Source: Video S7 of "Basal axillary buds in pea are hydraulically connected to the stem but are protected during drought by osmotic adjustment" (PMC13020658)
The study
The authors grow pea (Pisum sativum cv. Torsdag) in a glasshouse, either well watered or droughted, and use optical dendrometers (fixed time-lapse cameras) to follow the size of the node-2 axillary bud and the stem beside it. Changes in profile area are used as a proxy for growth and turgor.

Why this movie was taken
It is one droughted replicate, D4. Single panel, no fluorescent marker: the backlit stem and node-2 bud are seen in profile, with a fixed black paper strip as reference to correct for thermal expansion of camera parts. Stipules at node 2 were cut off 14 d after sowing to expose the bud. Watering stopped at day 20; plants were rewatered on day 50. The number at top left appears to be plant age in days (17 in the first frame, 53 in the last); the replicate label at top right turns blue upon rehydration. Photoperiod 12 h. The dendrometers recorded every 5 min, but the movie's frame interval is not stated. No scale bar.

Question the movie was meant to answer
How do the dimensions of the bud and the adjacent stem change over days and nights, during water deficit and after rewatering?

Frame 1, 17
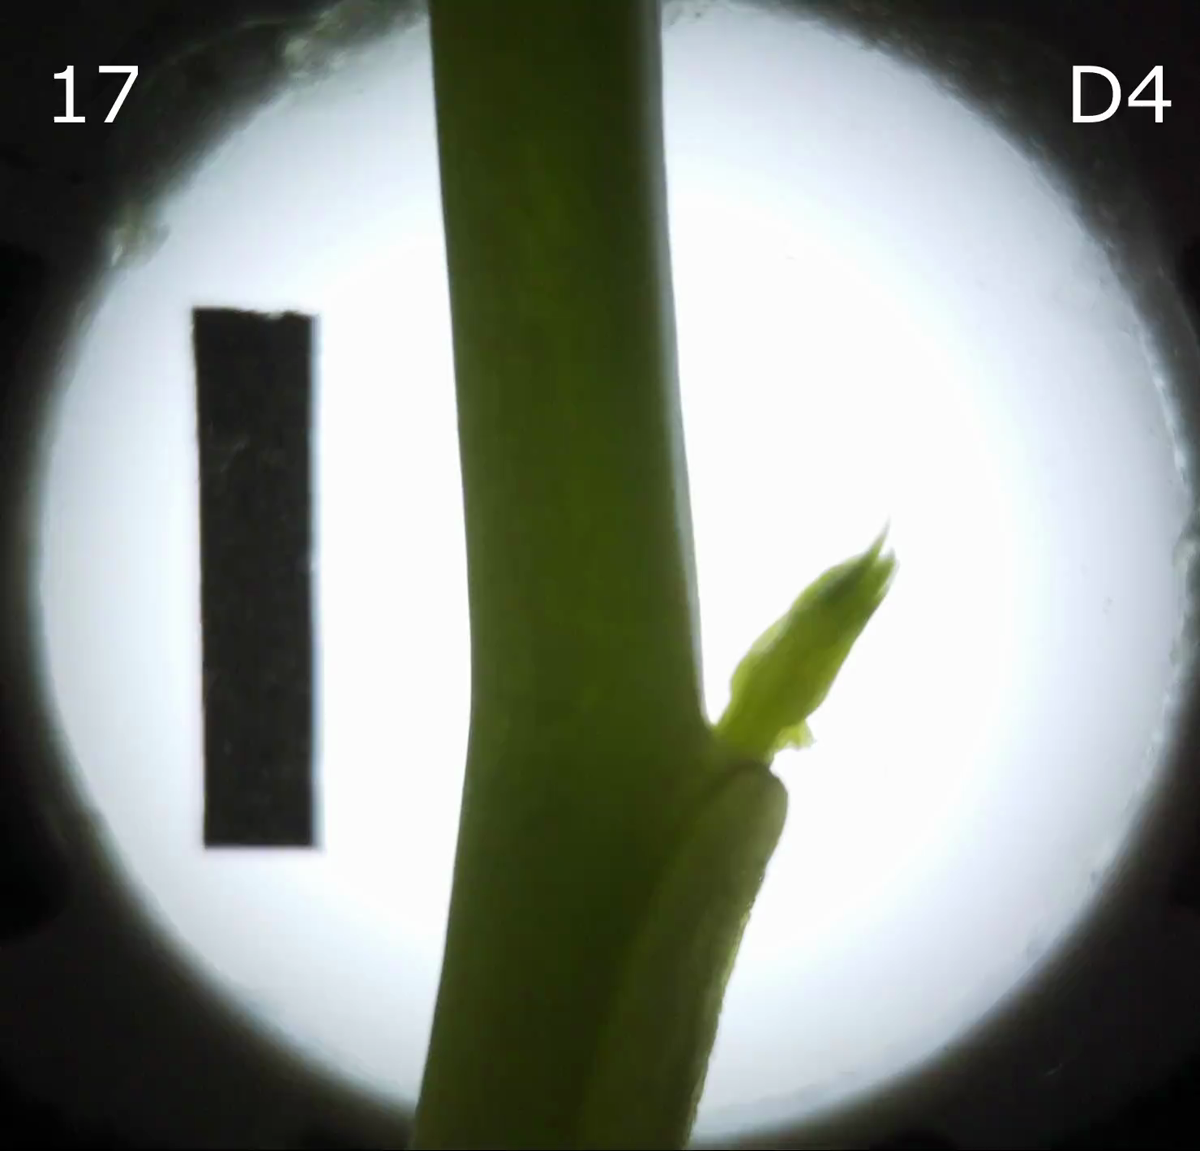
The pea shoot carries a small side shoot held in reserve: the node-2 axillary bud, attached to the main stem by a short stalk. Young leaves and stipules overlap around what is presumably a hidden meristem. The blunt, rough-edged flank beneath it is probably the base left when the stipules were cut off to expose the bud.

In pea generally, auxin exported from the shoot tip, together with strigolactone, restrains such buds, while cytokinin and sugar promote outgrowth. Growth also needs water: turgor must stretch the cell walls beyond their yield point. The stem supplies that water through xylem, and in other plants daytime transpiration puts the xylem under tension, drawing water from the surrounding living tissue so that stems shrink by day and refill at night. The experiment asks whether the bud follows the stem through these cycles, and how each fares once soil water runs out and then returns.

At day 17, three days before watering stops, the plant looks well hydrated: the stem is thick and smooth-sided, and the bud is plump, pale and unwrinkled. Its leaves remain closed to a pointed tip, with no elongated branch yet, so it is at most at an early stage of outgrowth. One frame cannot tell whether it is dormant or growing slowly.

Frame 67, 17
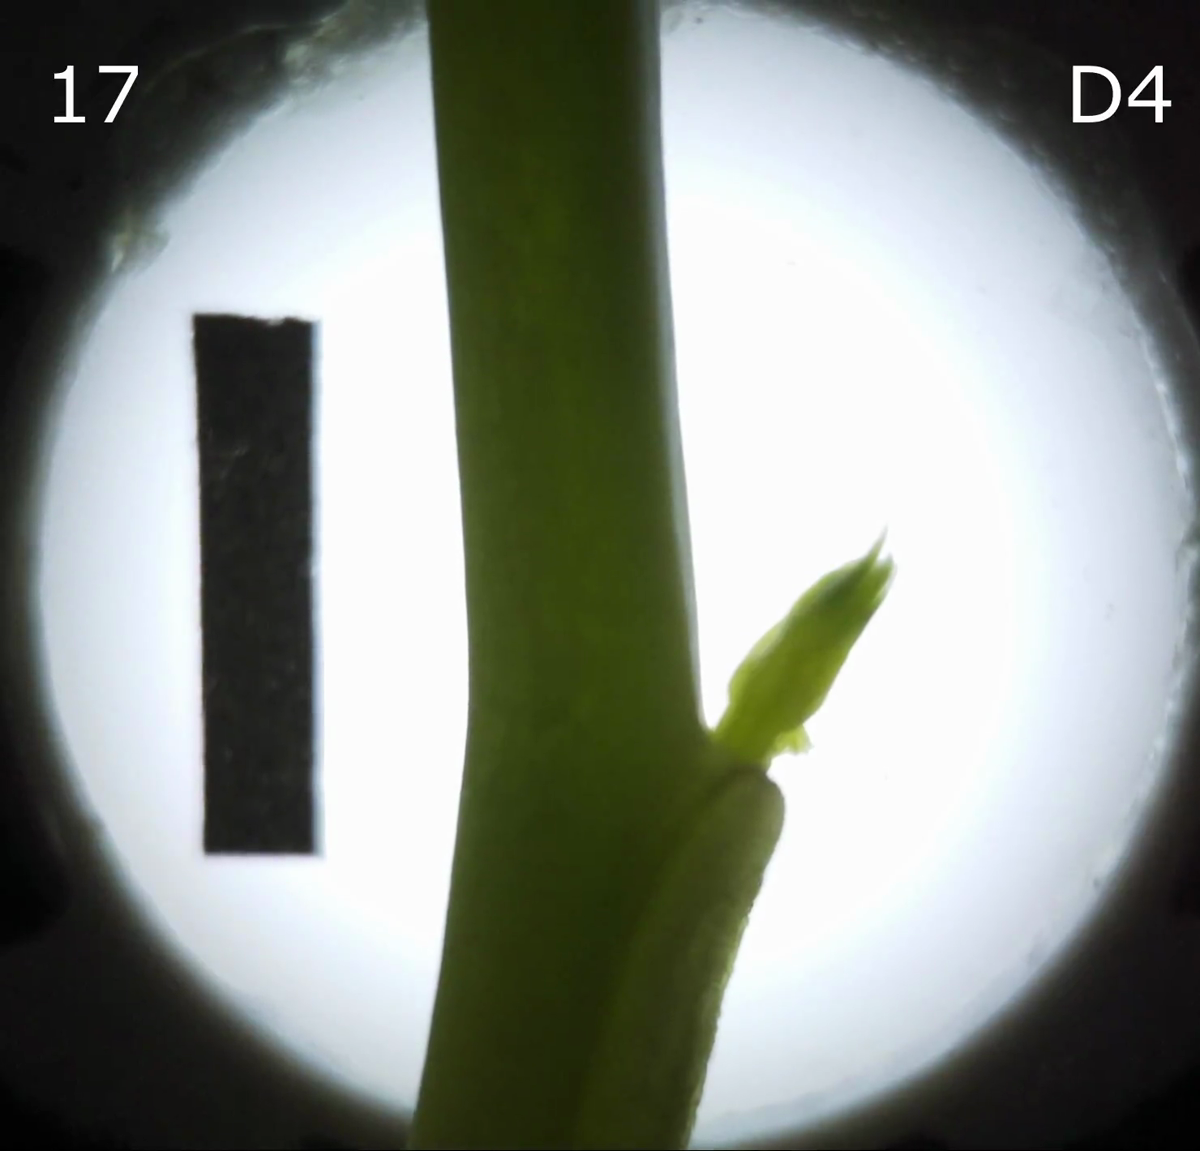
The bud and stem hold their size over this part of day 17, which suggests that water entering the living tissue roughly balances what leaves it. The stem keeps the same width above and at the node, and the bud keeps its length, plumpness and closed, pointed leaves. The bud tip appears to drop slightly, but the reference strip drops by about the same amount, so this is camera drift, not shrinkage or bending.

With soil water still plentiful, the roots are probably replacing transpired water quickly enough to limit any draw on the stem's stores. A daily swing of around one percent could still be too small to see here, and the time of day is unknown. The steady bud rules out rapid outgrowth over this stretch, but slow growth and dormancy both remain possible. This serves as the well-watered baseline against which later shrinkage can be judged.

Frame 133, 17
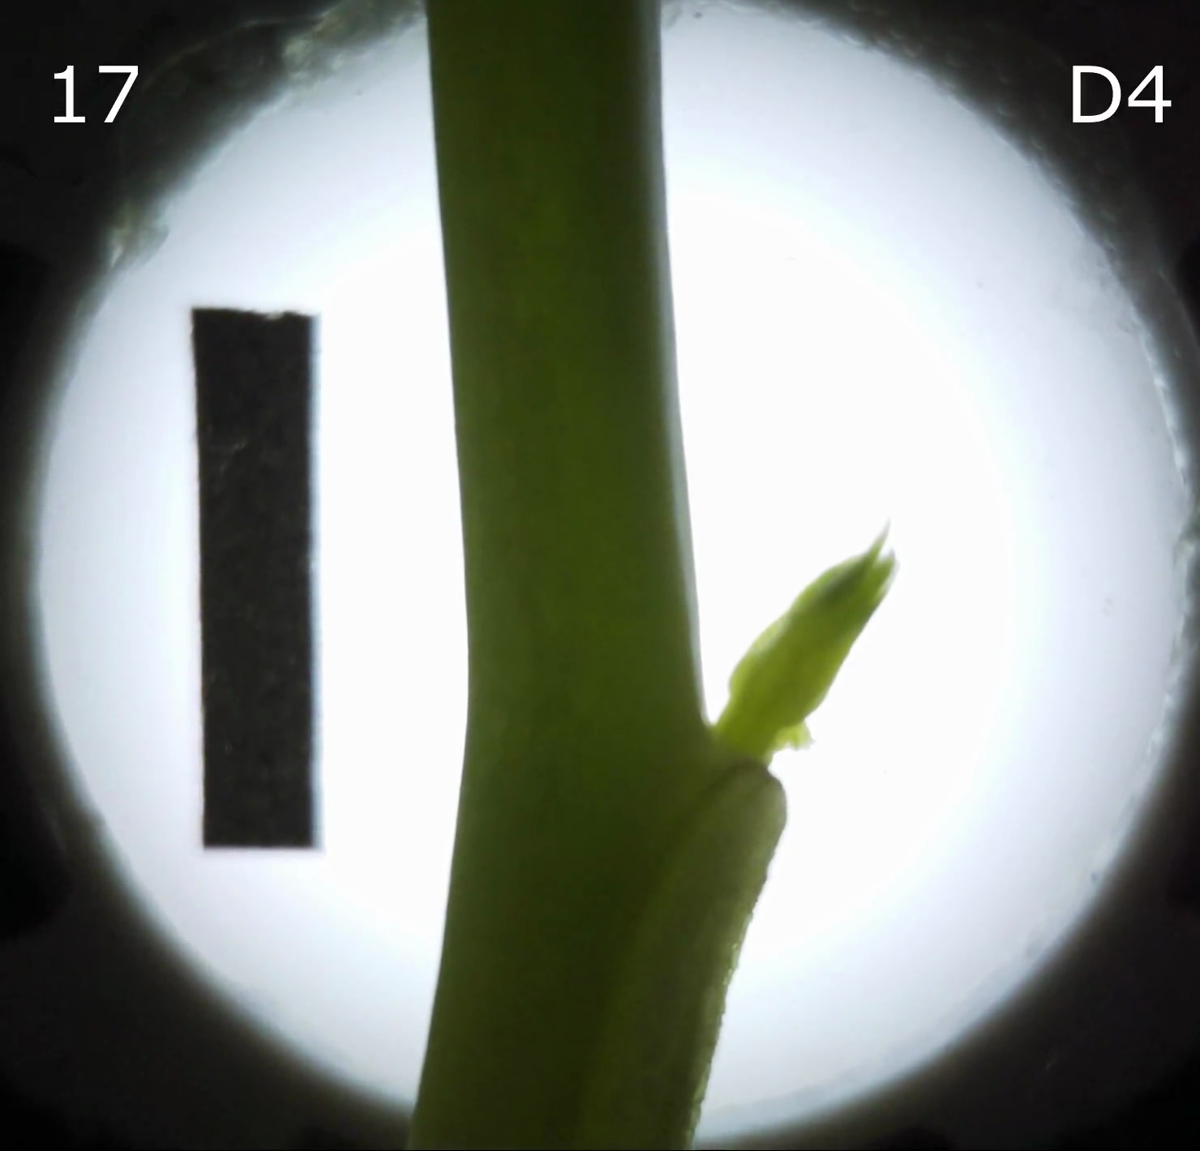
The stem dips slightly and then swells as this part of day 17 passes into night, while the bud ends at the size it had before. The stem narrows by roughly a quarter of a percent, then widens by about one percent, finishing a little thicker than it began the day. The bud contracts by a similarly small amount and recovers. Bud, node and reference strip rise together as the camera cools at the end of the warm daytime phase, so that lift is not elongation.

This order fits daytime transpiration drawing a little water from the stem's living tissue, followed by refilling and some true growth once demand falls. The draw is small, as expected with soil water plentiful.

The interval spans about eleven hours, enough for a fast-growing shoot to lengthen visibly. The bud does not, which strengthens the case against rapid outgrowth without showing true dormancy. With watering still in place, hormonal restraint from the main shoot is a likelier brake than lack of water, but the movie cannot test that.

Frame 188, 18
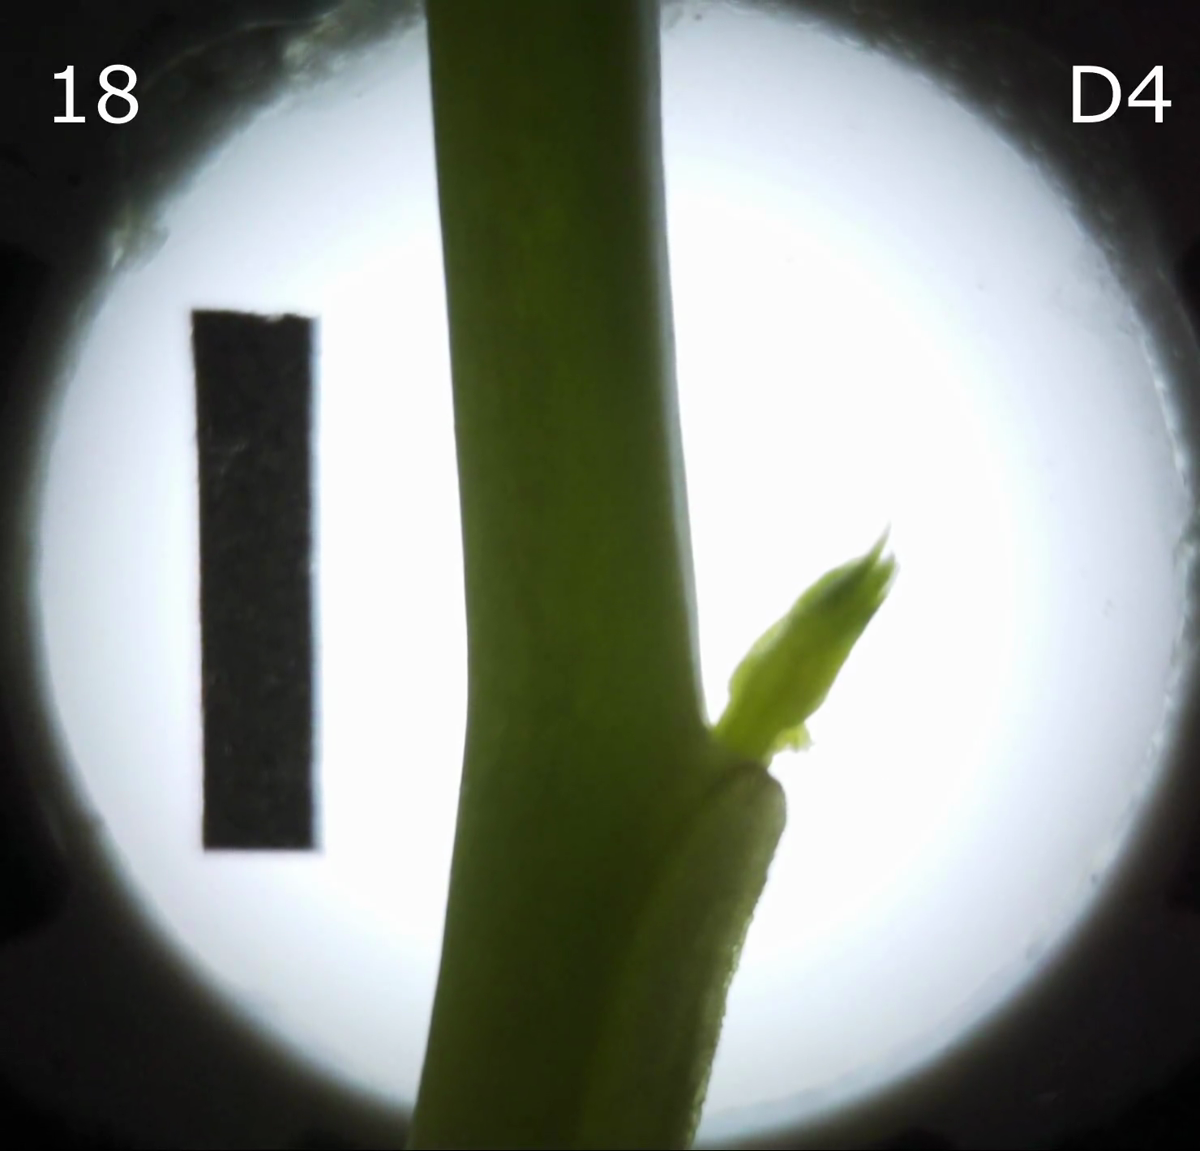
The bud and stem carry their water balance unchanged through the night into early day 18. The bud keeps its length, plumpness and closed leaf tip, and the stem stays within about a tenth of a percent of its starting width. The slight drop of the bud tip matches that of the reference strip, so it is camera movement.

The interval lasts about ten hours, and the strip stays in its cool, raised position until near the end, so this is mostly darkness. With stomata probably closed, xylem tension should be low. The stem had already swollen by the evening, so there is little left to refill and a flat night is what a well-hydrated stem should show.

Night is also when high turgor would favour wall expansion, so the lack of visible bud growth fits a restraint other than water shortage, although slow growth remains possible.

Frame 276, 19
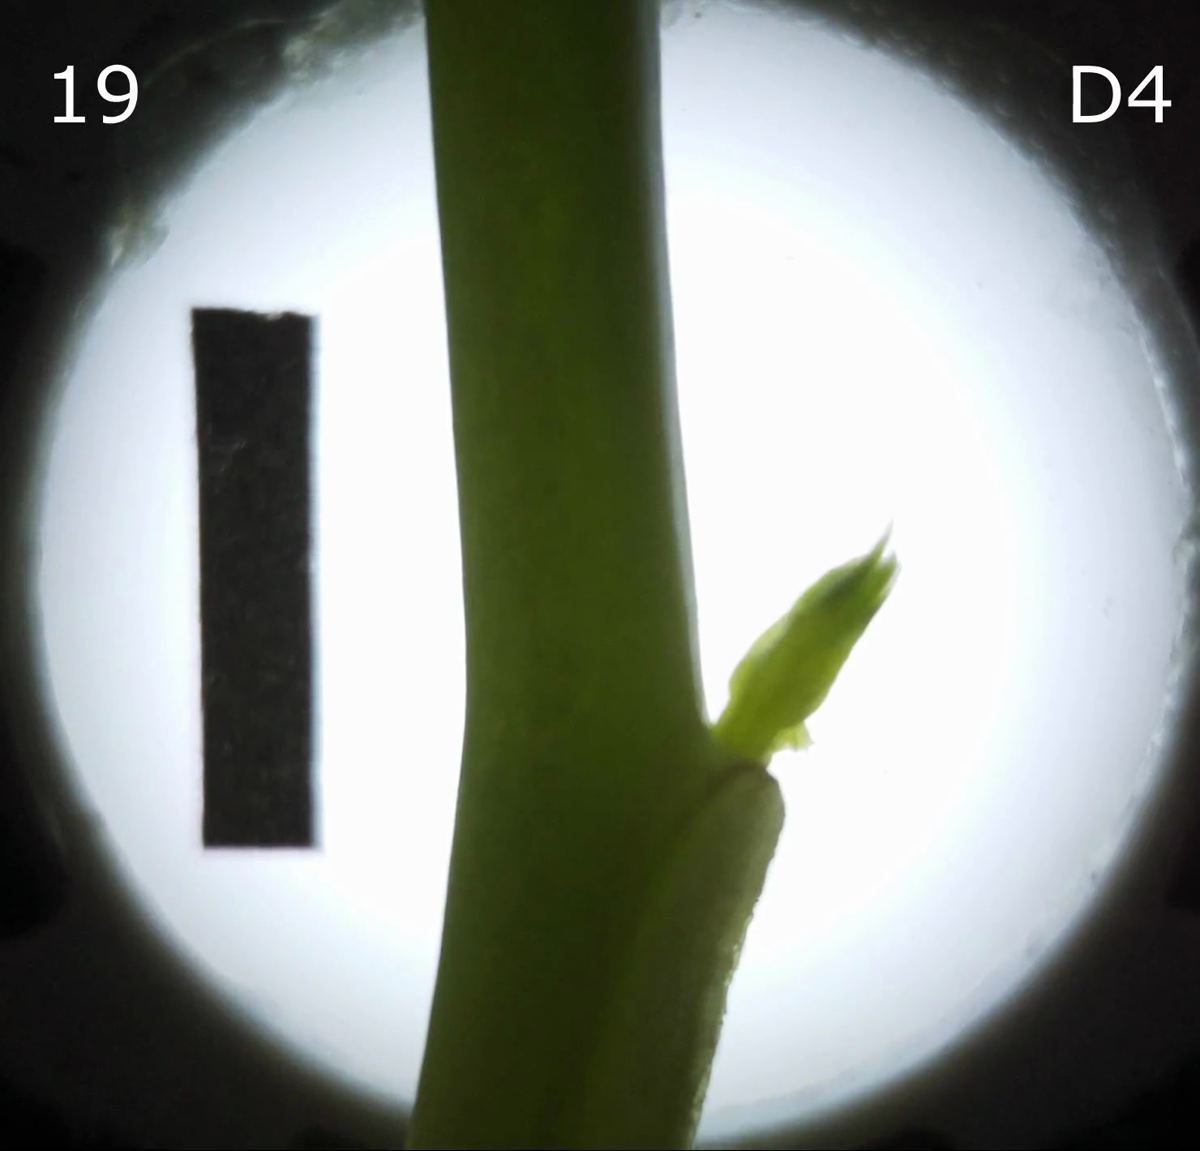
The stem continues to thicken while the bud keeps its size through the rest of day 18 and into day 19. The stem narrows by only about a quarter of a percent during the warm daytime hours, then swells in the evening and ends about half a percent wider than it began. The bud contracts by about one percent by day and recovers, keeping its plump outline, closed leaf tip and length.

The interval covers daylight and the following evening. Such a small daytime dip suggests that the watered roots replace transpired water almost as fast as it leaves, so the stem's stores are little depleted. Because the stem finishes wider than the previous evening, part of the night gain is probably radial growth and not only refilling.

The bud has now gone well over a day without clear outgrowth despite good hydration, which fits restraint by the main shoot, though very slow growth remains possible.

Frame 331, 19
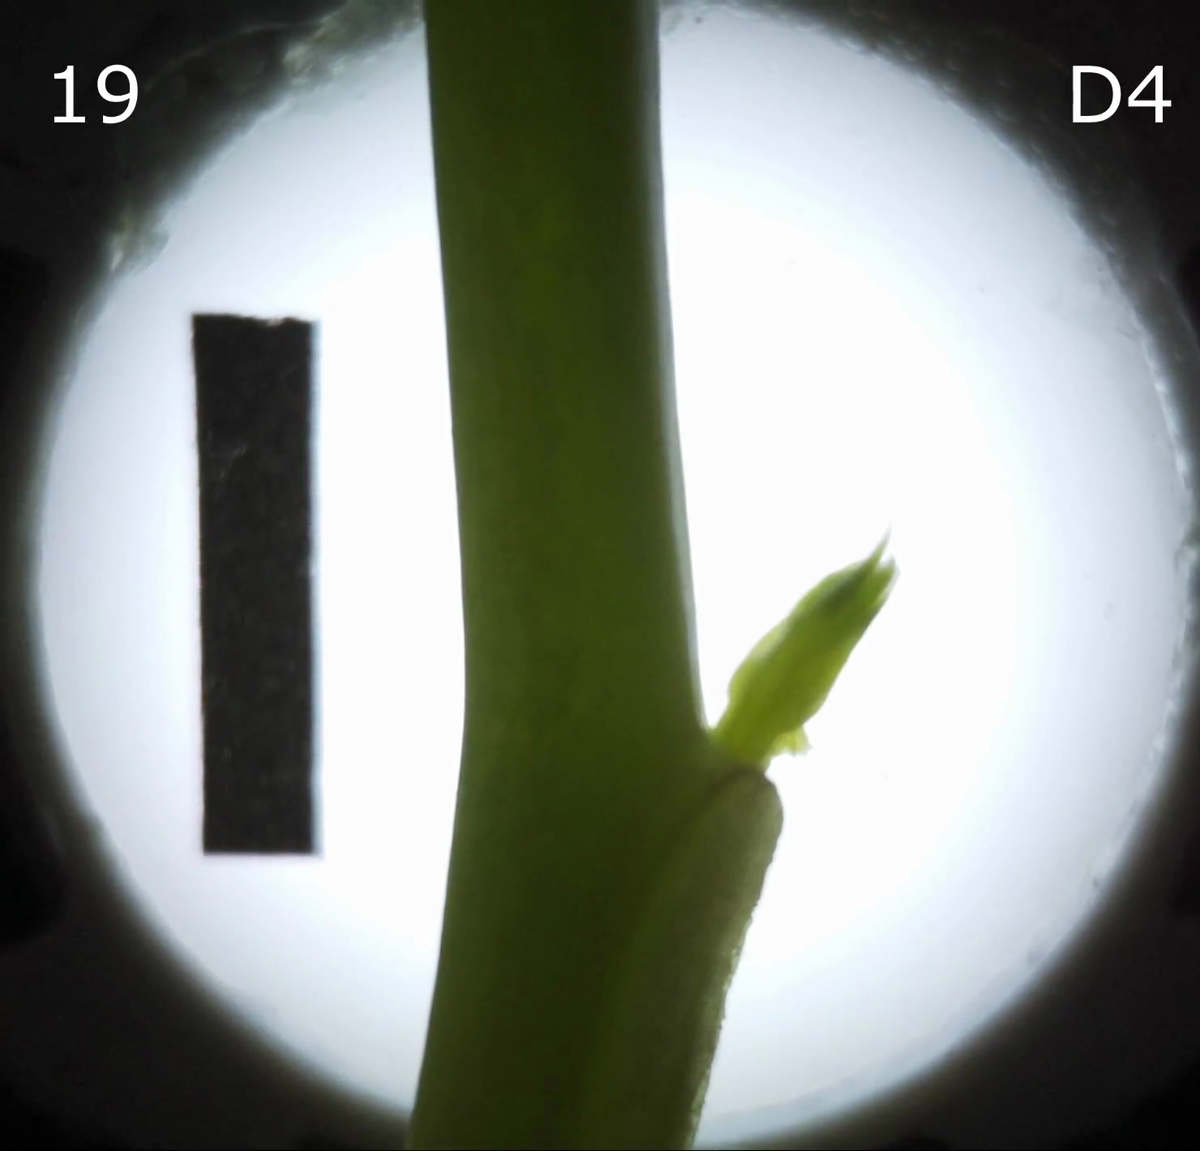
The bud and stem keep their water balance through this part of day 19, the last full day before watering stops. The bud stays plump, with its leaf tip closed and its length unchanged, and the stem's flanks keep the same spacing above and at the node. The bud and node stay put for most of the interval and drop only near the end, together with the reference strip, so this is camera movement, not drooping.

That late shift may mark a change in glasshouse temperature, since camera parts expand with heat. If it is morning warming, transpiration is probably about to rise, and the stem would have spent the preceding night with little to refill. The absence of visible swelling fits a stem already near full hydration. The bud also shows no outgrowth under these conditions, so any growth it makes is too slow to see here, and its restraint cannot yet be blamed on drought.

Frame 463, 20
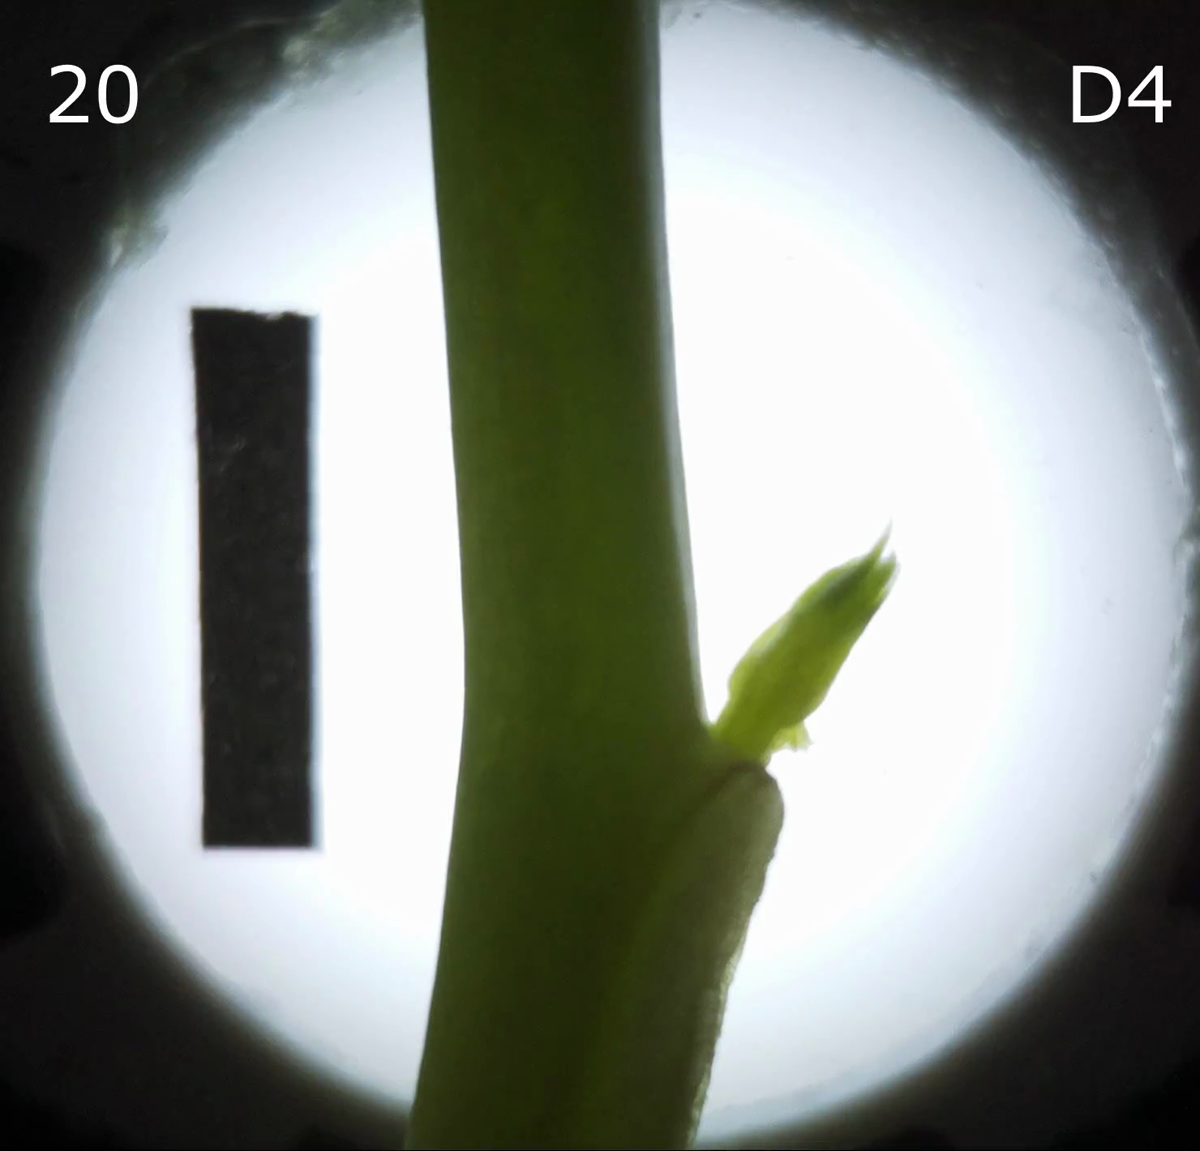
The stem goes on thickening slowly as the plant enters day 20, when watering stops. Over nearly a full day it narrows by about a third of a percent in the warm hours, then swells overnight to end about half a percent wider. The bud stays plump, with its leaf tip closed and its length unchanged, contracting a little by day and recovering by night. Bud, node and reference strip rise together, which is camera movement, not growth.

The daily dip and overnight recovery fit a small draw of transpired water from the stem's stores that the roots make good. The net gain is probably radial growth, since a fully refilled stem that merely cycled would return to the same width.

Stopping irrigation does not dry the roots at once. Water left in the pot should keep supplying the xylem, so later shrinkage would depend on how fast transpiration empties that reserve. The bud enters the drought small and turgid, probably held back by the main shoot, although very slow growth cannot be excluded.

